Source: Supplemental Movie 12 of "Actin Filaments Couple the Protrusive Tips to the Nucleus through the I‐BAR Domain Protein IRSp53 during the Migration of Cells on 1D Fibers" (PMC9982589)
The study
The authors knock out IRSp53, an I-BAR domain protein that links the curved plasma membrane to actin, in U251 human glioblastoma cells. They compare how cells spread, protrude, pull and migrate on single suspended nanofibers (135 or 500 nm diameter) and on flat surfaces.

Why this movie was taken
It belongs to a set of lattice light-sheet movies of actin in knockout cells given back either GFP alone or GFP-IRSp53, on fibers or on flat glass. The label in the frame reads "2D glass, U251 IRSp53-KO + GFP-IRSp53", so this is the add-back cell on glass. The signal is Halo-tagged actin, sparsely labelled with Halo-TMR and shown as an intensity heat map (dark blue/purple low, white high); the GFP channel does not appear to be shown. Single panel, a 3D rendering inside a gridded box. The printed clock runs from 0 to 99 s, apparently about 1 s per frame. Scale bar 5 µm.

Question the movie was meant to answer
How does actin move near the cell's edge over time in this cell on a flat surface?

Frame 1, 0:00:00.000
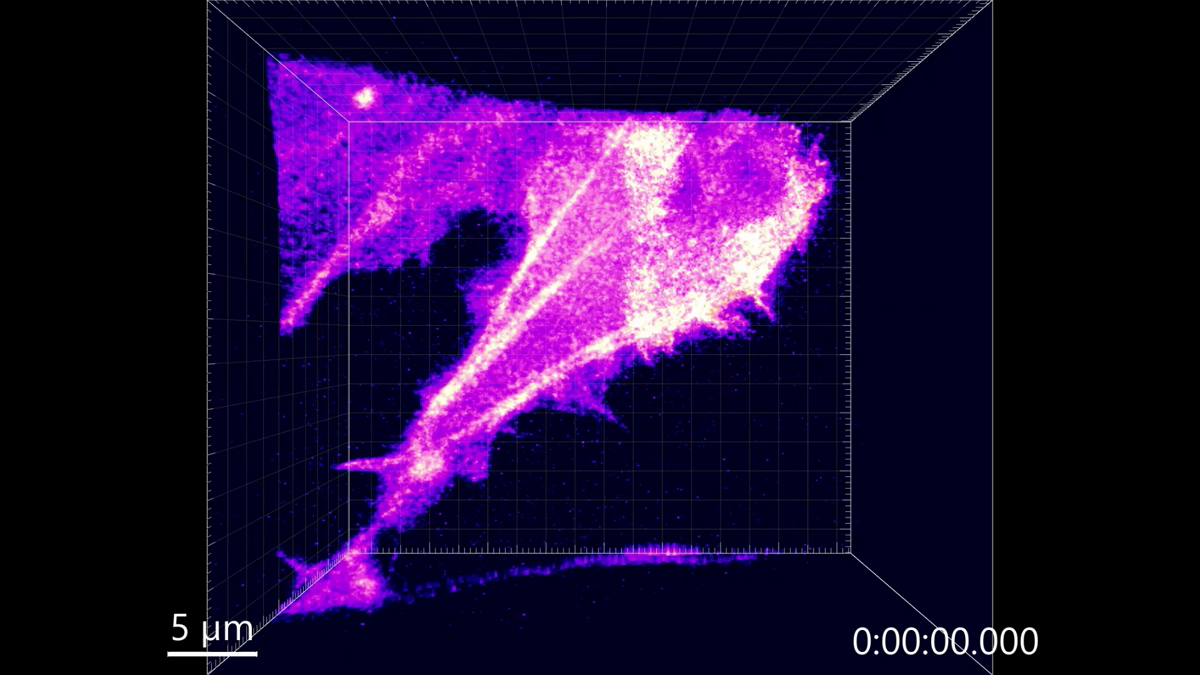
This glioblastoma cell is probably set up to pull against glass through actin bundles, while its broad margin, rich in actin, can be pushed outward by filament assembly. In spreading cells generally, Arp2/3-branched filaments growing against the membrane drive lamellipodia, parallel bundles drive filopodia, and myosin II draws the network rearward and tensions stress fibers anchored at adhesions. IRSp53 binds curved membrane through its I-BAR domain and recruits actin regulators such as WAVE, Mena/VASP and Eps8 through its SH3 domain. Here GFP-IRSp53 has been returned to knockout cells, and the Halo-actin signal lets us ask how actin moves near the edge on a flat surface.

At time zero the cell is already spread and polarized. Straight actin bundles, probably contractile stress fibers, converge from the cell body into a tapering arm that ends in a small, splayed foot, probably an adhesion site. The margin between two arms is concave, as expected of an edge under tension. Actin is densest in a band behind the broad, rounded edge, though cell thickness could add to that signal. Short spikes there and along the arm could be filopodia or retraction fibers; one frame cannot tell growth from withdrawal. The straight-cut sides are probably limits of the imaged volume.

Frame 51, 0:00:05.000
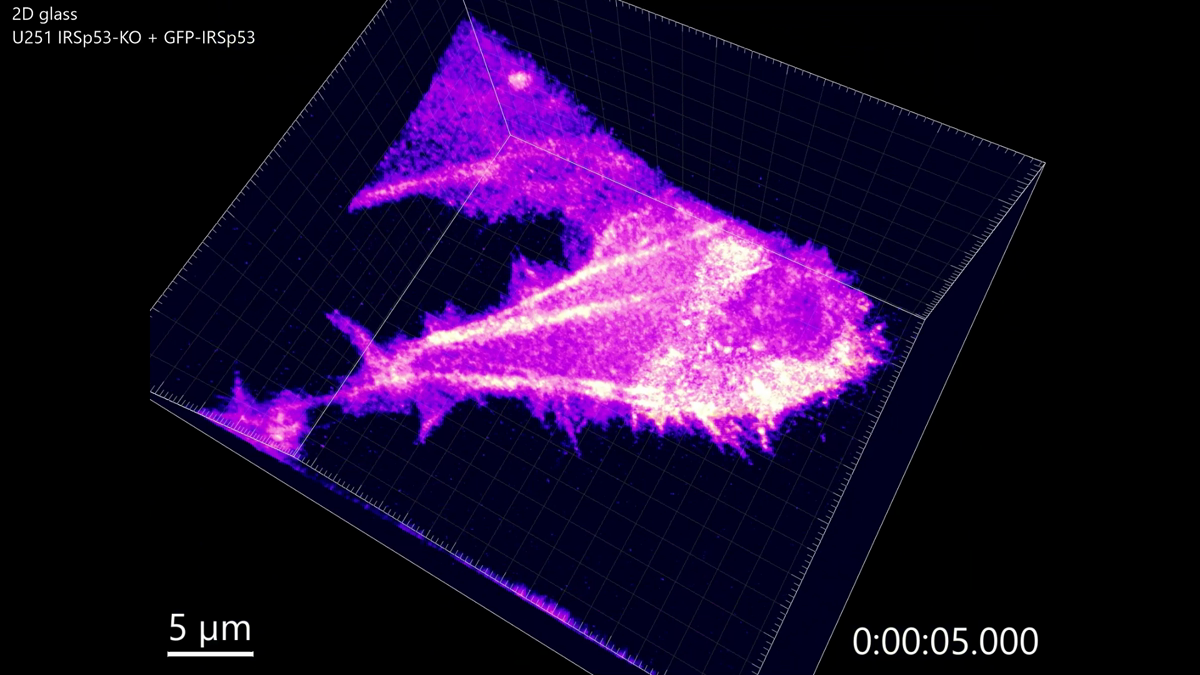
The cell remodels actin at its margin within five seconds, while its stress fibers hold still. The views at 0 and 5 s, before the turn, nearly match, so these changes are real. Along the dense edge, a few short projections give way to several slender, actin-containing spikes. A blunt web on the arm draws to a point whose tip moves outward by nearly 1 µm, as expected if a bundle assembles within it rather than the web merely pulling back. This fits the speed of filopodial assembly known from other cells. The finger at the arm's narrow end shifts along the arm toward the cell body by somewhat under 1 µm, which could reflect inward actin flow at its root. IRSp53 could help by holding curved membrane together with actin elongators, though this movie alone cannot show that.

Behind the edge, part of the continuous dense actin becomes more granular, perhaps as the network turns over. The stress fibers keep their layout, so tension is probably steady, and the link to the foot thins slightly. The arm's apparent swing comes from rotating the view while the clock stands at 5 s.

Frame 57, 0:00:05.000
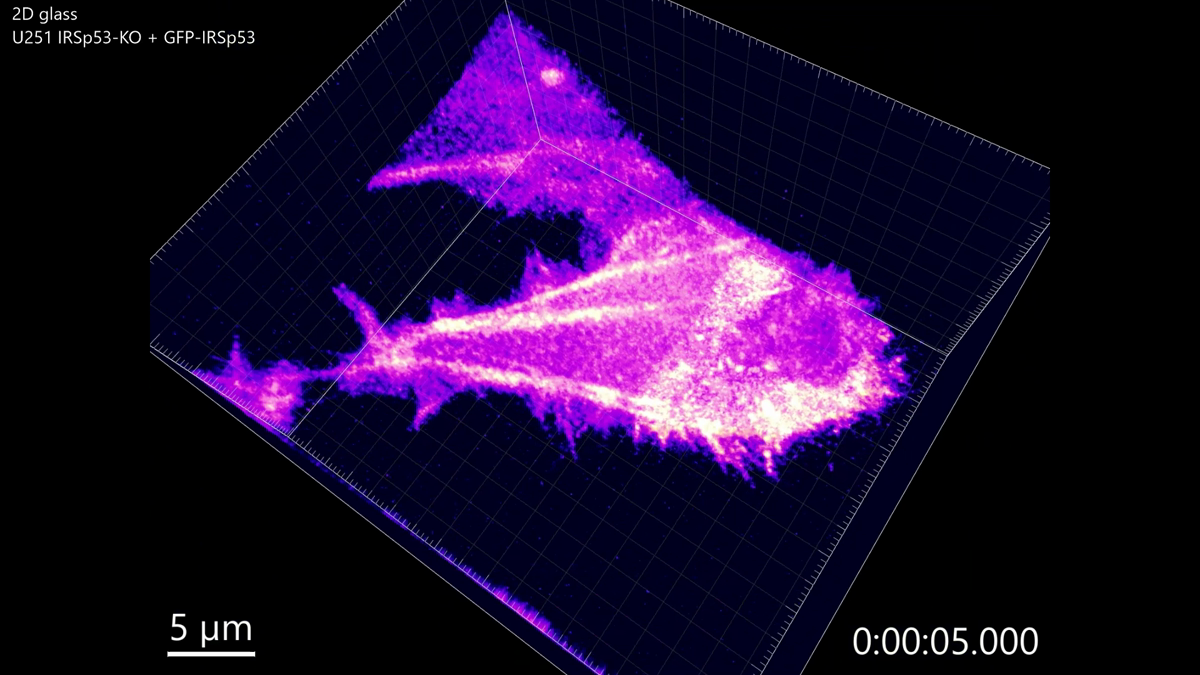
The cell shows no actin remodelling here, because the clock stays at 5 s and the view simply turns around the same volume. The apparent swing of the arm and the changed angles of its spikes are therefore not growth, retraction or contraction.

The second viewpoint does help with the architecture. The stress fibers still converge into the arm, and the slender connection to the foot remains continuous, consistent with a contractile arm held at a distant adhesion. The dense actin behind the rounded edge stays the strongest signal, so it is unlikely to come from one viewing angle alone, though a thicker cortex or cell body could still contribute. The marginal spikes persist as discrete actin-containing projections, but one time point cannot separate filopodia from retraction fibers.

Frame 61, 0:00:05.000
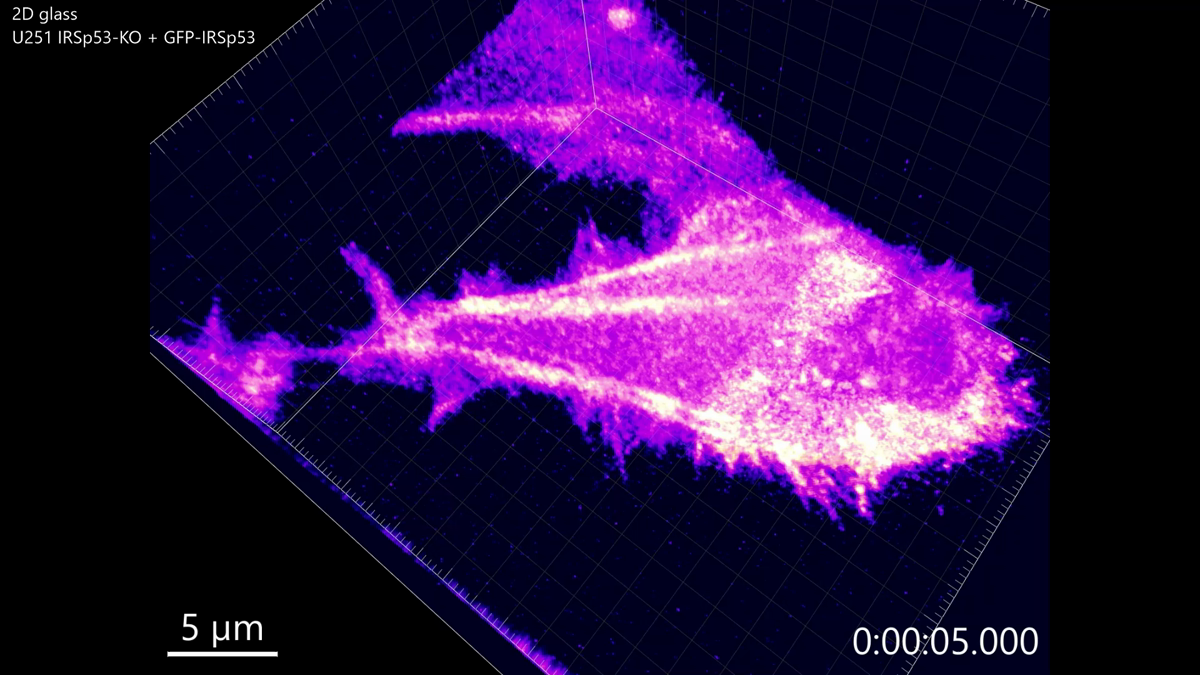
The cell does not advance in time here. The clock remains at 5 s while the view enlarges and turns, so the apparent widening of the cell and lengthening of its spikes are not spreading or actin assembly.

The closer view does clarify how actin is divided within the broad end. Dense, granular actin curves behind the spiky margin and continues into a bright patch on the inner side, partly enclosing an oval region with less actin and a few bright puncta. The patch's border toward the arm is straight and parallel to the sides of the imaged volume, so it is probably an imaging boundary and not a border in the actin network. The oval could be the nucleus, which largely excludes filamentous actin, or a thinner part of the cell; without a nuclear marker, this is a guess. Several marginal spikes are rooted in the dense band, as expected if filopodial bundles emerge from a cortical network, though retraction fibers could look similar.

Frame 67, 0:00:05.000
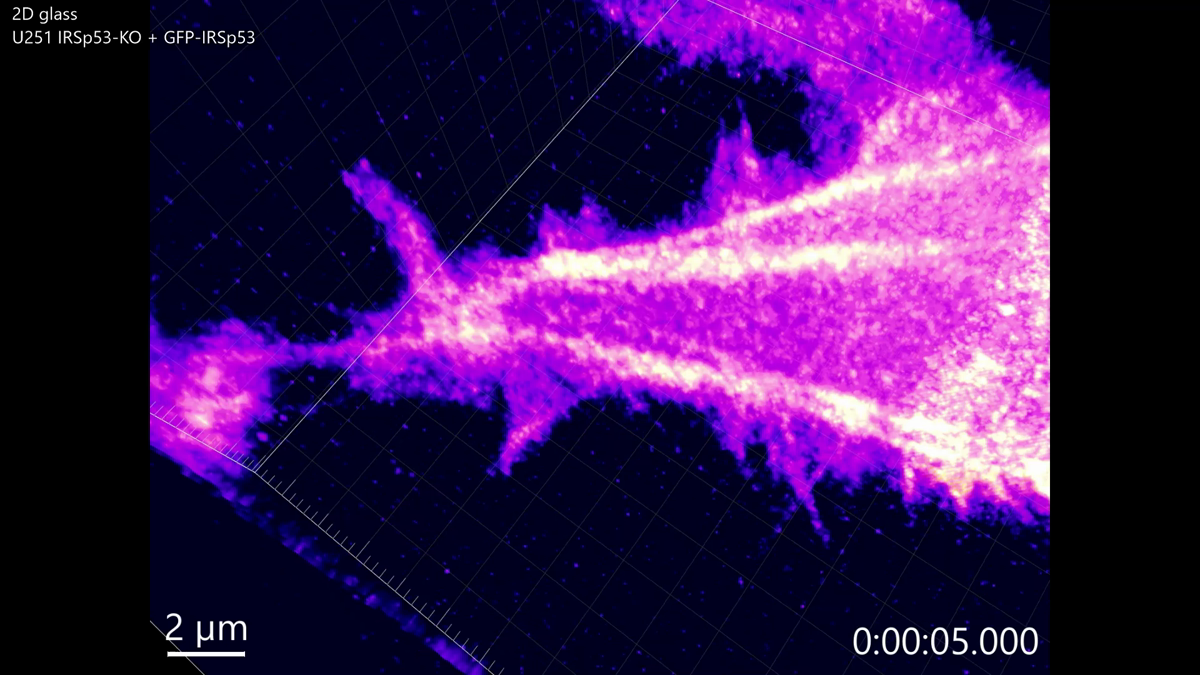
The cell again does not advance in time: the clock holds at 5 s while the view closes in on the arm, so nothing here is growth or contraction.

The closer view shows how the arm may carry load. Three thick actin bundles, probably stress fibers, converge on a neck where their signal merges, and only a thin, dimmer strand continues to the foot. I earlier treated the foot as the likely anchor for these bundles; the neck may be an adhesion site too, with the foot held by a weaker tether.

Thinner actin-containing margin lies outside the bundles and rises into spikes. The finger at the neck, roughly 3 µm long and nearly 1 µm wide, looks too thick for a single filopodium, though blur widens it. The triangular web opposite, brighter toward its tip, suggests membrane stretched to a point of attachment, but a small protrusion could look the same.

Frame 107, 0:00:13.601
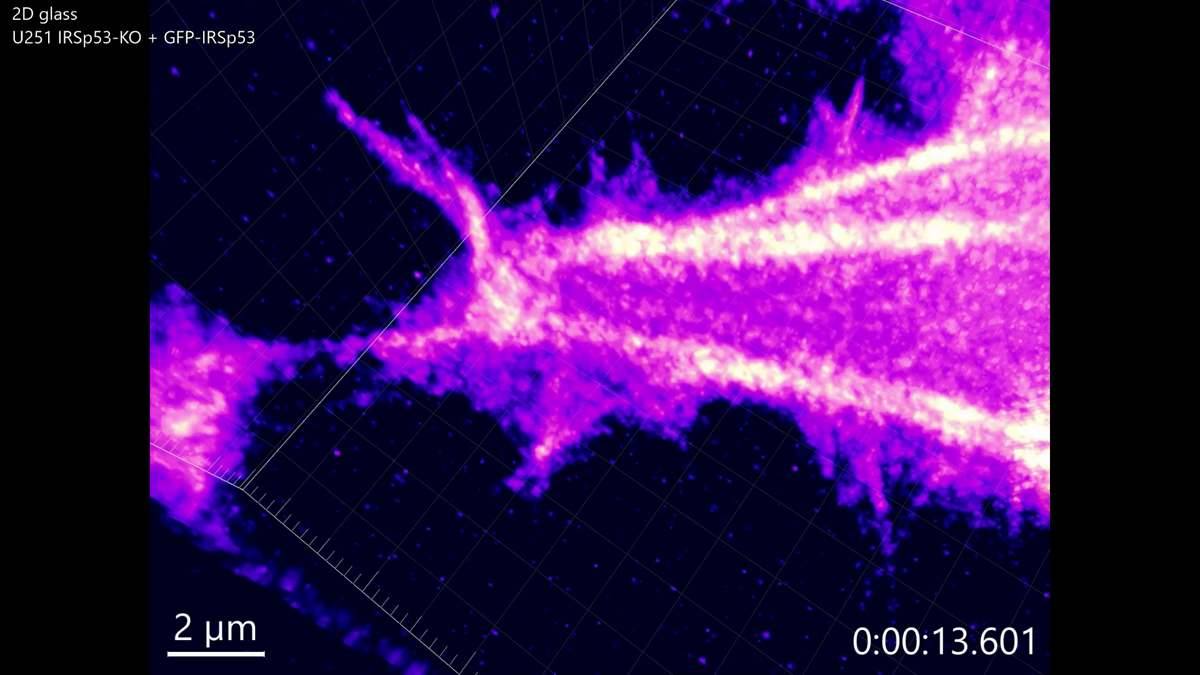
The arm extends and slides its finger over 8.6 s while its stress fibers keep their layout, so actin at the edge moves against a largely stable contractile framework. Allowing for the closer view, the finger's tip advances by roughly 1 µm, about 0.1 µm/s, while its blunt end forks by about 7 to 9 s and then resolves into two slender prongs. This supports my view that it was not a single filopodium. Over the same seconds the finger's root travels along the arm toward the cell body at about 0.07 µm/s, as expected if the network holding it flows rearward, though a finger swinging on its base could add to this. A bright actin strand strengthens along the root and joins the neck, perhaps as loose filaments are bundled.

Opposite, the triangular web keeps its reach but broadens at its base as a thin, actin-poor margin fills in beside it by roughly half a micrometre or more. Branched-actin assembly probably pushes this membrane outward. IRSp53 could couple membrane curvature to these changes, but its location is not shown. The tether to the foot grows dimmer and patchier, suggesting less filament there, without visible recoil.

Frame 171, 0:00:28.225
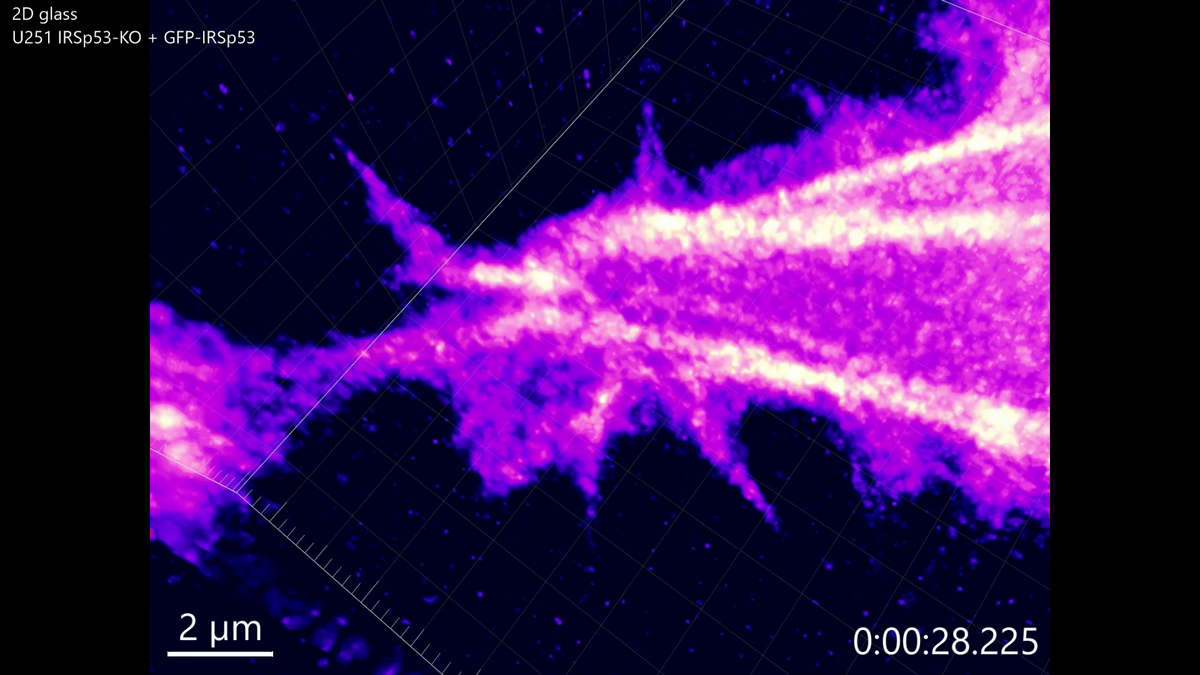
The arm reorients its actin at the neck while its stress fibers keep their layout, so the front changes course within a steady contractile frame. The finger's two prongs first fuse by about 18 s, as if filaments or membrane zipped together, while its root keeps sliding toward the cell body. After about 22 s the finger gives way: its outer part tilts toward the foot first, moving the tip by about 1 µm in two seconds, and its bright root then swings from crossing the neck to lying along the arm, leaving a kink. A tip that moves this freely is probably not firmly attached. Inward flow or myosin tension bending the strand as a local adhesion yields could do this, though sideways remodelling of a protrusion could look similar.

The tether regains actin and widens, and the foot's margin fans out toward the arm by about 1 µm, so the earlier dimming was not lasting loss and the foot itself is active. Opposite, the triangular web becomes a broader, actin-poor sheet, probably through branched assembly. Beside it, a small bump becomes a spike that advances by nearly 1 µm after 25 s. Its speed suggests filopodial elongation, although the withdrawing margin beside it also exposes it. IRSp53 could support these bends, but this is not shown.

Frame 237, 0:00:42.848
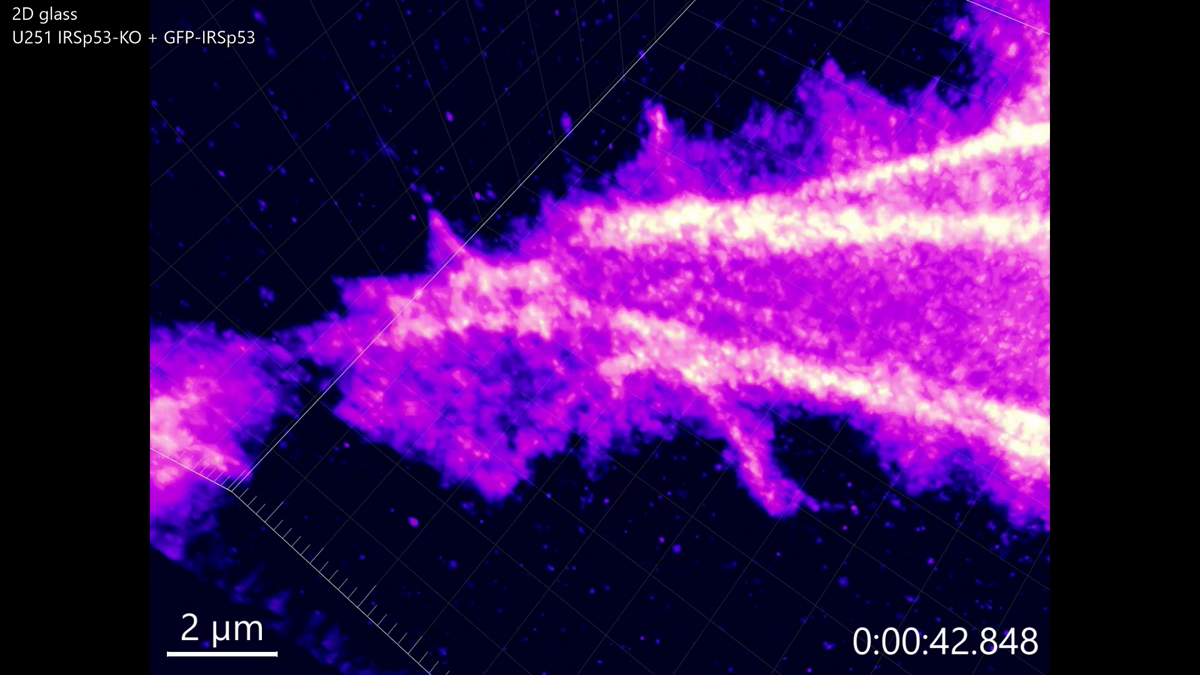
The arm switches from spiky to sheet-like protrusion near the neck. The finger shortens steadily from nearly 3 µm to about 1 µm as the margin beside it fills in, so its withdrawal and partial engulfment both contribute. The actin-poor sheet opposite spreads about 2 µm toward the foot, mostly after 33 s, taking in its neighbouring spike. This speed, about 0.15 µm/s, is plausible for branched-actin assembly. A second thin sheet advances past the outer stress fiber, surrounding the base of its spike.

At the neck, the compact strand loosens into a broad granular patch while the stress fibers behind hold their layout. Local unbundling or release of tension could supply actin for the sheet, but this is a guess. The foot changes too: its margin fans toward the arm until about 33 s and then withdraws by about 1 µm as the tether narrows to a faint, nearly broken link. This could be the foot's own protrusion cycle or slack taken up as the link weakens, so the load on the link stays unclear. The spike on the sheet's side stops lengthening and gains a blunt, hooked end, perhaps attached to the glass.

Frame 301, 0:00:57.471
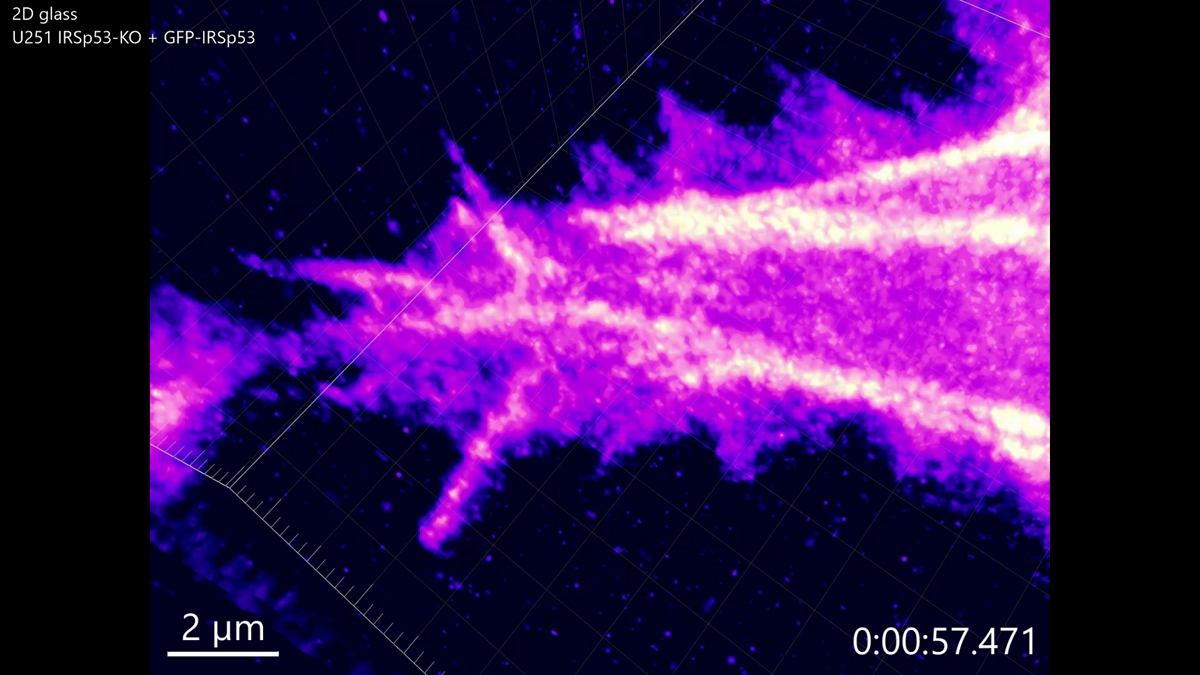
The arm swings back from sheet to spikes: its thin sheet withdraws, exposing actin ribs and building a new projection. The sheet's outer margin draws back by up to about 1 µm from 45 s, leaving its blunt corner as a bright finger some 3 µm long, including the rib still inside the sheet. The tip moves about 1.5 µm outward and toward the foot, roughly half of it before 52 s, so exposure by retreat, growth and swinging overlap. Weakened branched assembly against continued inward flow, with bundled filaments surviving, could explain this.

Toward the foot, the neck's front corner grows a tapering spike by nearly 2 µm, about 0.13 µm/s, more convincing as filopodial elongation. The hooked spike holds until about 52 s, then shortens within seconds, as expected if its tip detached. The neck's granular patch resolves into strands, one continuing a stress fiber and another crossing into the regrowing old finger, suggesting rebundling that could feed these projections. The stress fibers behind barely shift.

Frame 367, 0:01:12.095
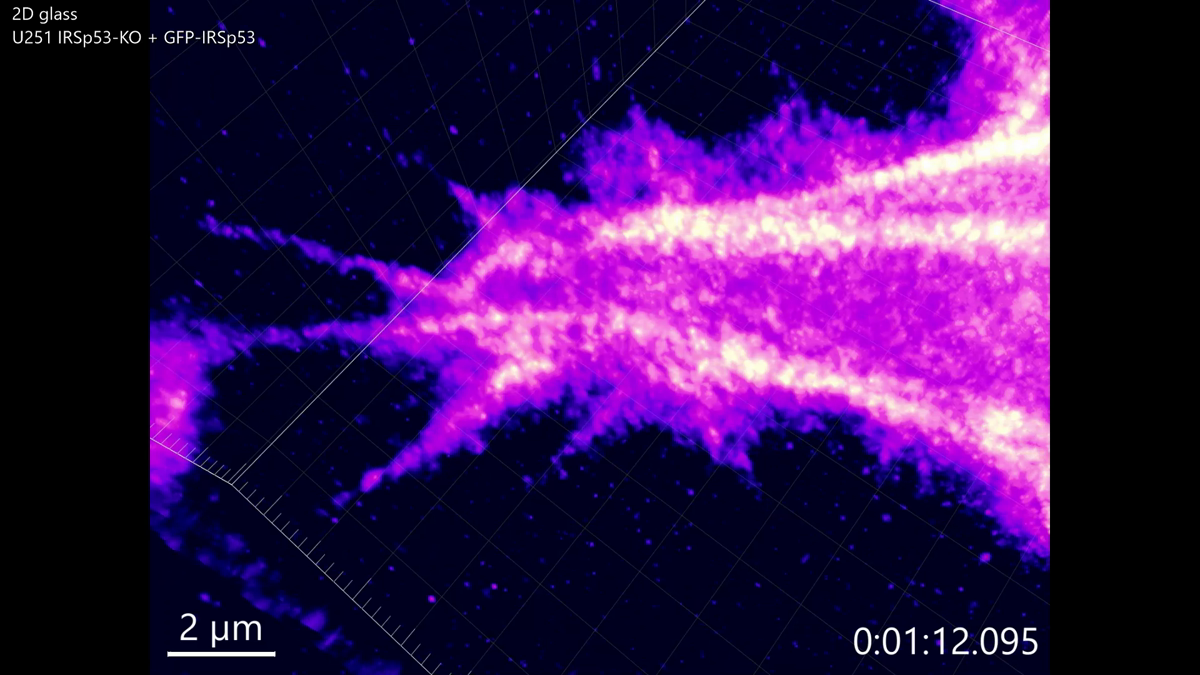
The arm consolidates its front into narrow actin bundles as the sheet between them collapses, continuing the switch from sheet to spikes. By about 64 s, most of the thin sheet between the long finger and the tether has gone, and the arm's broad end has drawn back by more than 1 µm. Over the same seconds, the finger swings its tip about 1.4 µm toward the foot with little change in length. Such pivoting suggests a tip not firmly attached, turned by flow or tension at its root. The finger then dims and frays at its end while its base broadens into a bright web, perhaps as filaments are drawn rearward.

The spike toward the foot turns away from the tether and thins. Its tip gains about 1 µm, but webbing withdrawn from its base exaggerates its growth. The old finger shortens by nearly 1 µm. The tether narrows into a straighter strand, which could mean tension, bundling or simply lost sheet. The stress fibers hold their layout.

